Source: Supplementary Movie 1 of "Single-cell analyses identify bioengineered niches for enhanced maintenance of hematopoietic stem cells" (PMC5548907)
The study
The authors sort long-term hematopoietic stem cells (HSCs) and three closely related multipotent progenitor populations (MPP1, MPP2, MPP3) from mouse bone marrow, and use single-cell gene expression and time-lapse microscopy to compare them and follow what they do in culture.

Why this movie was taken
It is one of four example movies, one per population; by its file order this one is the HSC (sorted as Lin- Kit+ Sca-1+ CD150+ CD48- CD34-). A single cell from normal C57Bl/6 mice was seeded in a hydrogel microwell 100 µm wide (the large circle) under basal conditions: serum-free medium with SCF and Flt3 ligand. The image is greyscale and no fluorescent marker is described. One panel, imaged every 3 h for 5 days; the clock in the corner runs from 0 h to 120 h. The authors scored cells as dead when they stopped moving on the microwell surface.

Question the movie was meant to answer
Does a single HSC divide during five days in basal culture, and if so, when and how many times?

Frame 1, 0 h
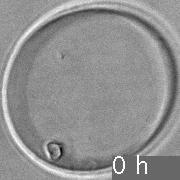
The system is a single long-term hematopoietic stem cell, taken out of the bone marrow and left without neighbours. In the marrow, other work shows, such cells mostly rest in G0, with little biosynthesis, held there by niche signals such as TGF-β, CXCL12 and thrombopoietin, and divide only rarely. Here that niche is gone. The medium supplies SCF, which acts through Kit, and Flt3 ligand, whose receptor was found on the surface of only about 5% of cells in this mouse gate [PMC5454949], so Kit is probably the main source of survival and growth signalling. To divide, a resting cell must first grow, switch on cyclin D–CDK4/6 and pass the restriction point; in other cultures the first HSC division comes on average at about 45 h [PMC5781326], later ones sooner. The experiment asks whether this minimal support is enough to drive the cell into cycle, or whether it only survives, or dies.

At 0 h the microwell holds one undivided cell, resting near the wall. It is about 8–9 µm across against the 100 µm well, with a continuous, sharp outline, which fits an intact small blood progenitor. Its slightly angular contour hints at active cortical actin, but one frame cannot show motility, and without a cell-cycle marker its quiescence is inferred from the sort.

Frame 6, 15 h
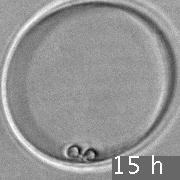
The HSC has completed its first division: a single cell is still present at 12 h, and by 15 h two similar, smooth-edged daughters lie side by side, their centres about 10 µm apart. Each is about three-quarters of the mother's diameter (6–6.7 against 8.8 µm), close to what halving one volume would give, and their matched, intact outlines argue against apoptotic fragmentation. Cytokinesis therefore fell within one 3 h interval, although mitosis itself was not caught. A faint feature between the facing edges could be a remaining midbody bridge, but it is not resolved.

Before dividing, the cell shuttled along the wall in steps of about 13–22 µm, pointed at 3 h and rounder later, so its actin cortex was probably active. It was nearly circular and perhaps slightly larger by 12 h, consistent with growth and approaching mitosis.

This timing weakens my earlier inference of quiescence. A G0 exit followed by S, G2 and M would normally take longer than 15 h, so this cell was probably already primed or cycling when sorted, with Kit signalling supporting completion; an unusually active cell inside the sort gate is the same explanation in other words. Similar daughter size says nothing about whether they share the same fate.

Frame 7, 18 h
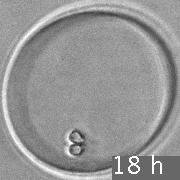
The two daughters have survived division and are rearranging as a pair: no third cell has formed, and both keep sharp, intact outlines. They have left the wall, moving about 12 µm into the well, nearly two daughter diameters, and the line joining them has turned by roughly a right angle. Their centres have closed from about 10 to 7 µm, with their edges now pressed together.

One daughter has become angular with a small point, while its sister remains round. Such a contour suggests that it is rebuilding a polarised actin cortex after mitosis, probably through Rac and Cdc42 with myosin II contraction, and may be pulling its sister along. Passive drift could contribute to the displacement, but would not explain the new shape. Adhesion molecules or a persisting midbody bridge could hold them together; neither is resolved.

Both are probably in early G1, growing under Kit signalling. The shape difference may be momentary and is no evidence of asymmetric fate.

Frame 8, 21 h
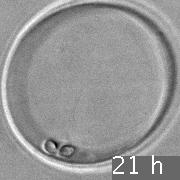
The two daughters are alive and still in G1 or later interphase, with no further division: the count stays at two and both outlines are intact. Allowing for a shift of the whole well, the pair has travelled roughly 13 µm back to the wall and now lies along it, having turned by most of a right angle again. Their centres have moved apart from about 7–8 to 10 µm, opening a narrow gap where their edges had been pressed together. Contact is therefore loose and reversible, which weakens the idea of firm adhesion, although a thin midbody bridge could still go unresolved.

Both cells are now oval or slightly angular, so the earlier shape difference was momentary, as suspected. Such changes fit actomyosin-driven motility in each cell, though drift may contribute to their shared movement. Sister identities cannot be followed across this 3 h gap. They look marginally larger, consistent with G1 growth, but focus could account for that.

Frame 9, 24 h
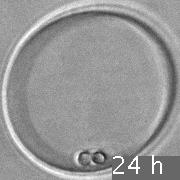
The two daughters remain alive in interphase, with no second division 9–12 h after their birth: both are intact and the count is still two. That is unsurprising, since cultured HSC progeny in other work usually need at least about 12 h, often more, to grow, replicate DNA and divide again.

The pair has travelled together. Allowing for the well's own shift, it has gone about 19 µm along the wall, the longest net move since division, and still lies parallel to it. The centres have closed from about 10 to 8 µm and the edges touch again, so contact opens and re-forms. Loose adhesion or crawling along the same wall could keep the sisters together, but drift or settling against the wall remains possible.

Both cells have become rounder than at 21 h, probably as cortical tension was redistributed. Neither is clearly enlarged, so this is not evidence of mitotic rounding. One sister's darker rim may only reflect focus and says nothing about fate.

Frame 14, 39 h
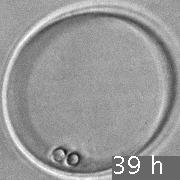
The two daughters have survived this interval without dividing again: the count stays at two, both outlines are intact, and they are now 24–27 h past their own birth. This interphase already outlasts the 12–15 h the founder took to divide in culture, which supports the view that the founder was partly through its cycle when sorted. SCF and Flt3 ligand have so far kept the daughters alive without driving a prompt second cycle. Probably they have a long G1, perhaps from weak cyclin D–CDK4/6 activity, or a drift back toward G0; slow S phase is equally unresolved.

At 27 h both cells were elongated and had moved off the wall, then rounded by 30 h, which fits actomyosin activity rather than mitosis, since no division followed. The pair stayed together, shifting about 10 µm along the wall and back, a reversal that argues against steady drift. Now both are nearly round; one looks slightly larger, possibly just focus.

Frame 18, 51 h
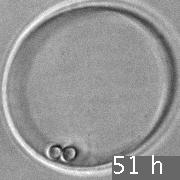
The two daughters are alive and still undivided 36–39 h after their birth: the count stays at two and both outlines remain intact. This interphase is now well over twice the founder's time to division in culture. SCF and Flt3 ligand are therefore sustaining survival without driving a prompt second cycle. Both sisters are nonetheless larger than at birth, about 7.5–8 against 6–6.7 µm across, so they are probably growing. That fits a prolonged G1 better than a full return to G0, but slow S or G2 remains possible without a cycle marker.

Allowing for the well's shift, the pair travelled about 14 µm along the wall by 42 h and had nearly returned by 45 h. It then barely moved until 48 h and shifted only a few micrometres by 51 h. The reversal fits intermittent crawling, although both cells stayed rounded and fluid motion could contribute. They remained neighbours throughout, opening a narrow gap at 48 h and touching again at 51 h.

The size difference at 39 h has largely gone, so it was no sign of lasting asymmetry; the sister that looked smaller has probably grown.

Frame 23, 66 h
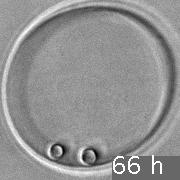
The two daughters have separated and now move independently, but neither has divided 51–54 h after birth: two intact cells remain. They first shifted together about 10 µm along the wall, nearly touching until 57 h. By 60 h one had moved about 14 µm back along the wall and its sister only about 6 µm, so their centres parted from about 9 to 17 µm, then to 24 µm by 63 h, before closing to about 20 µm as both moved the other way by 66 h. Between 60 and 63 h, one travelled roughly 7 µm while its sister barely moved relative to the well. Uniform drift cannot explain that, so active actomyosin crawling is more likely. Such separation makes a persisting midbody bridge very unlikely and suggests that any adhesion was weak.

The sister that elongated at 54 and 60 h, then rounded, has looked slightly larger since 57 h. Its elongation was cortical remodelling, not cytokinesis. Both sisters have grown since birth, to about 7.5 and 8.4 µm across, which is near a doubling of volume. SCF and Flt3 ligand therefore still support survival and growth without a second division. A prolonged G1 is the simplest reading, though S or G2 is possible in either cell; a full return to G0 is less likely.

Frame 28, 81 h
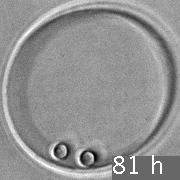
The two daughters remain alive but have become much less mobile, and neither has divided 66-69 h after birth: two intact cells remain. Allowing for the well's shift, each ends only about 1-3 µm from its 66 h position, and their centres stay 16-20 µm apart, closing slightly by 81 h. Neither contact nor wide separation recurs, in contrast to the earlier crawling.

The cells still make small contour changes, and the sister that looked smaller at 66 h is slightly elongated at 81 h, so the actin cortex is probably still active. Low motility alone does not show death, though the study scored lasting immobility that way; I see no blebbing, shrinkage or fragmentation.

That sister has grown from about 7.5 to 8.3 µm and has nearly caught up with the other, at about 8.6 µm; both now approach the 8.8 µm at which the founder divided. Growth argues against early decline and against deep G0. In cultured human long-term HSCs, enlargement continues even when a CDK4/6 inhibitor holds the cells in early G1 [PMC7616366], so prolonged G1 with continuing biosynthesis under Kit signalling is the most economical reading, though arrest in S or G2 is not excluded.

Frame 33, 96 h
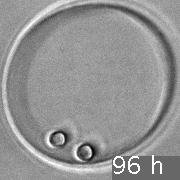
The two daughters have survived to 96 h without dividing again, 81–84 h after birth, but one has regained motility. Both intact cells kept nearly fixed positions until 90 h. Then the sister that was elongated at 81 h, round by 84 h, moved about 5 µm along and against the wall by 93 h and about 7 µm off it by 96 h, after allowing for the well's shift. Its neighbour stayed within roughly 2 µm, becoming slightly elongated at 90 h and then rounding.

The abrupt change of direction in one sister alone suggests actomyosin crawling rather than shared drift, though local fluid motion is not excluded. It weakens the idea of decline for the mobile sister; the other's shape change also suggests a live cortex, less decisively.

Rounding here did not lead to cytokinesis, yet both cells have kept growing slowly and now match the founder's size at its division, about 8.5–9 µm across. Size alone is therefore not what withholds a second division. Kit signalling is probably supporting survival and biosynthesis while the cells stay in prolonged G1, or less likely in S or G2. Their unequal motility could be momentary and is no evidence of different fates.

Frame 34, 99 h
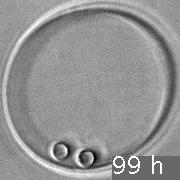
The mobile daughter is still active and has reversed course, while its sister stays put. Neither has divided 84-87 h after birth: two intact cells remain. Allowing for the well's shift, the mobile sister moved about 4-5 µm back toward the wall, undoing most of its last excursion, while its neighbour moved less than about 1 µm. Their centres therefore closed from about 18 to 16 µm.

An out-and-back path in one cell fits intermittent actomyosin crawling with little persistent polarity, probably because nothing in this medium gives a direction. Passive settling back against the wall could also produce the return, so it is weaker evidence of crawling than the outward move was.

Both cells are round, without blebbing or clear enlargement, so nothing points to apoptosis or approaching mitosis. The still sister may be resting or slowly declining; one 3 h interval cannot separate these. Survival without proliferation, probably under Kit signalling, remains the best reading.

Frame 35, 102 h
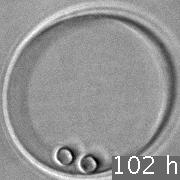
The two daughters remain alive-looking and undivided 87-90 h after birth, and this interval adds little: two intact cells lie beside the wall, with no blebbing, shrinkage or clear change in size. Allowing for the well's shift, both moved about 1-2 µm in the same direction along the wall, and their centres closed only slightly, from about 16 to 15 µm. Because the movement was small and shared, gentle drift explains it as well as crawling does, so it does not show that the previously still sister has become active again.

One cell is slightly more oval than at 99 h, perhaps from minor remodelling of its actin cortex, though the change is near the limit of what can be resolved. Neither cell shows a cleavage furrow. Survival without a second division, probably in prolonged G1 under Kit signalling, remains the best reading, but slow decline is not excluded.

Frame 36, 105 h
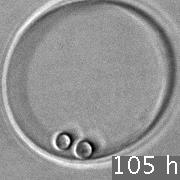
The two daughters remain intact and undivided 90-93 h after birth, and they are drawing nearer to each other. Allowing for the well's shift, the sister against the wall moved about 2-3 µm along it toward its neighbour, which moved less than about 1 µm, so their centres closed from about 15 to 13 µm. Because the displacement was unequal, uniform drift explains it less well than the shared movement at 102 h. Weak actomyosin crawling in one cell is possible, but local flow or settling along the curved wall could do the same. The approach is no evidence of attraction between the sisters, which have met and parted before.

Both cells are nearly round, with no cleavage furrow or blebbing. The less mobile one looks slightly smaller, but focus could account for that, so it is not yet a sign of shrinkage. Survival without a second division remains the best reading.

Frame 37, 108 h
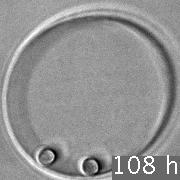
The two daughters have abruptly separated, and the sister that barely moved up to 105 h has travelled farthest. Allowing for the well's shift, it went about 10 µm, roughly its own diameter, and now rests against the wall, while its neighbour moved about 4 µm the opposite way along the wall. Their centres parted from about 14 to 27 µm, the widest spacing reported so far. Opposite movements rule out uniform drift, so actomyosin crawling in at least one cell is the likelier cause, though a local swirl or jolt remains possible because both cells stay round.

If it crawled, the less mobile sister was resting rather than declining, and its slightly smaller look at 105 h was no sign of shrinkage, since the two now match in size. Both are intact, without blebbing or a furrow, 93-96 h after birth, and at about 9.3 µm are now slightly larger than the founder was before it divided. They can evidently be mobile and grow without dividing, which fits prolonged G1, probably under Kit signalling, better than a G0-like state.

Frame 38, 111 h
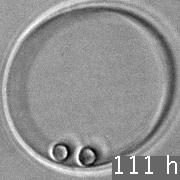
The two daughters remain alive-looking and undivided 96-99 h after birth, and they have largely undone their sudden separation. Allowing for the well's shift, one sister travelled about 8 µm along the wall toward its neighbour, which moved only about 2 µm toward it, so their centres closed from about 27 to 16 µm. A single jolt at 108 h would not explain this return, so intermittent actomyosin crawling with little directional memory gains support. Both cells are still nearly round, however, and opposing local flow or settling along the curved wall remains possible. Coming back together is no evidence of attraction, since the approach stopped short of contact.

The less mobile sister looks slightly larger and more angular, perhaps from minor cortical remodelling, but focus could account for this. Neither cell shows a furrow, blebbing or shrinkage. Continued survival in prolonged G1, probably under Kit signalling, remains the best reading.

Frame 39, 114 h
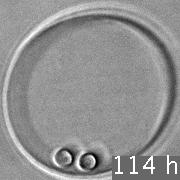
The two daughters remain alive-looking and undivided 99-102 h after birth, and their movement has settled again. Allowing for the well's shift, each moved only about 2 µm. Both moved slightly off the wall, and the sister that travelled farthest in the last interval also edged toward its neighbour, closing their centres from about 16 to 14 µm. The shared part could be gentle drift or an imperfect correction for the well's shift. The approach could be weak crawling, but it is too small to add support for that.

The less mobile sister has lost the larger, angular look it had at 111 h, so that was momentary cortical remodelling or focus, not a step toward mitosis. Both cells are round and similar in size, with no furrow, blebbing or shrinkage. One quiet interval after larger moves fits intermittent motility and is no sign of death. Survival without a second division, probably in prolonged G1, remains the best reading.

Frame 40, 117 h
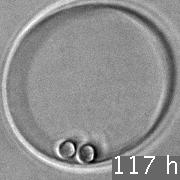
The two daughters remain alive-looking and undivided 102-105 h after birth, and they have drawn together again, to their closest reported spacing since they parted around 60 h. Allowing for the well's shift, one moved about 2-3 µm along the wall toward its neighbour, which moved about 1-1.5 µm, partly toward it, so their centres closed from about 14 to 12 µm and only a narrow gap separates them. Converging paths are not uniform drift. Weak actomyosin crawling is possible, but settling along the curved wall could bring both cells together just as well. Both also lie about 1 µm nearer the wall, undoing the small offset at 114 h, which was therefore probably drift or an imperfect correction.

One sister is slightly more oval, near the limit of resolution, with no furrow. Neither cell shows blebbing, shrinkage or a clear change in size since 114 h. Survival in prolonged G1, probably under Kit signalling, remains the best reading.

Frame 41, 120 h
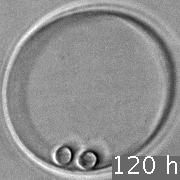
The movie ends with the HSC having divided once, between 12 and 15 h, and both daughters still undivided 105-108 h after birth. Over this last interval they moved apart again. Allowing for the well's shift, one went about 2 µm along the wall and the other about 1 µm the opposite way, so their centres opened from about 12 to 15 µm. Opposite movement is not uniform drift, but such small steps could be weak actomyosin crawling or local flow. The sister that was slightly oval at 117 h is rounder, so that shape was no prelude to division.

Both cells keep sharp outlines, without a furrow, blebbing or shrinkage, so neither looks apoptotic. They are about 9.5 µm across, half as wide again as at birth and slightly wider than the founder just before it divided. Basal SCF and Flt3 ligand thus seem to sustain survival and growth without a second division here, probably through Kit, with the daughters most likely in prolonged G1, although arrest in S or G2 would look the same. Cell-cycle markers would be needed to test this, and one founder cannot represent all HSCs.

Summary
A mouse HSC removed from its marrow niche must survive and divide on SCF, probably acting through Kit, and Flt3 ligand, whose receptor few HSCs carry [PMC5454949]. This cell moved along the well wall, rounded by 12 h and became two similar daughters by 15 h. Cultured HSCs elsewhere take on average about 45 h to divide first [PMC5781326], so this one was probably already primed or cycling when sorted. The daughters stayed together until about 57 h, opening and re-forming contact, then parted by 60 h and moved independently by 63 h. They were nearly still from 66 to 90 h, but one moved again by 93–96 h and both shifted at 108–111 h, probably by intermittent actomyosin crawling, although local flow is possible. Both grew slowly throughout, past the founder's size, yet neither divided or looked apoptotic by 120 h. The medium therefore sustained survival and growth, without a second division for 105–108 h after birth.

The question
For this cell, the movie answers clearly: yes, it divided once. One cell is present at 12 h and two at 15 h, so division fell within that 3 h interval, although mitosis itself was not caught. The count is two in every later frame. Matched, intact daughters that persist for days rule out fragmentation of a dying founder. Late movement at 108–111 h suggests that both were alive then; viability at 120 h is likely, though final steps of 1–2 µm cannot prove it. A small shrunken body in the MPP2 well, probably a dead cell, shifted less than 0.3 µm per interval from 27 h, so passive movement can be far smaller than this, but round cells by a curved wall may drift more. For HSCs as a population the answer is only partial, because this is one founder.

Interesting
First, the daughters grew without dividing. Each was about 6–6.7 µm across at birth, 7.5–8.4 µm at 66 h, 8.4–9 µm at 93–96 h and 9.5 µm at 120 h, against 8.8 µm for the founder at 12 h. Volume therefore rose roughly threefold, if the cells are near-spherical. That argues against deep G0. In human HSCs, growth continues during early G1 arrest [PMC7616366], so long G1 is the simplest reading; arrest in S or G2 is possible. Confidence in growth is good, since loss of focus would not widen the outline's inner edge as well; the absolute sizes are less certain. FUCCI reporters and DNA content would test the phase.

Second, the first division was fast but the next never came. The example MPP cells did the reverse: first divisions came by 51 h (MPP1), 39 h (MPP2) and 33 h (MPP3), and their daughters began dividing about 39, 42 and 18 h later. If those wells had the same medium, it can support a second cycle, so the block lies partly in these daughters. The founder may have carried cell-cycle commitment from the marrow that they could not renew. Timing is certain; the cause is a guess. A CDK2 activity reporter, and adding thrombopoietin after division, would test it.

Third, motility paused for about 24 h and resumed without division, so stillness alone may misclassify resting cells as dead. Confidence is moderate, because flow could contribute. Viability dyes, faster imaging and myosin II inhibition would test it.

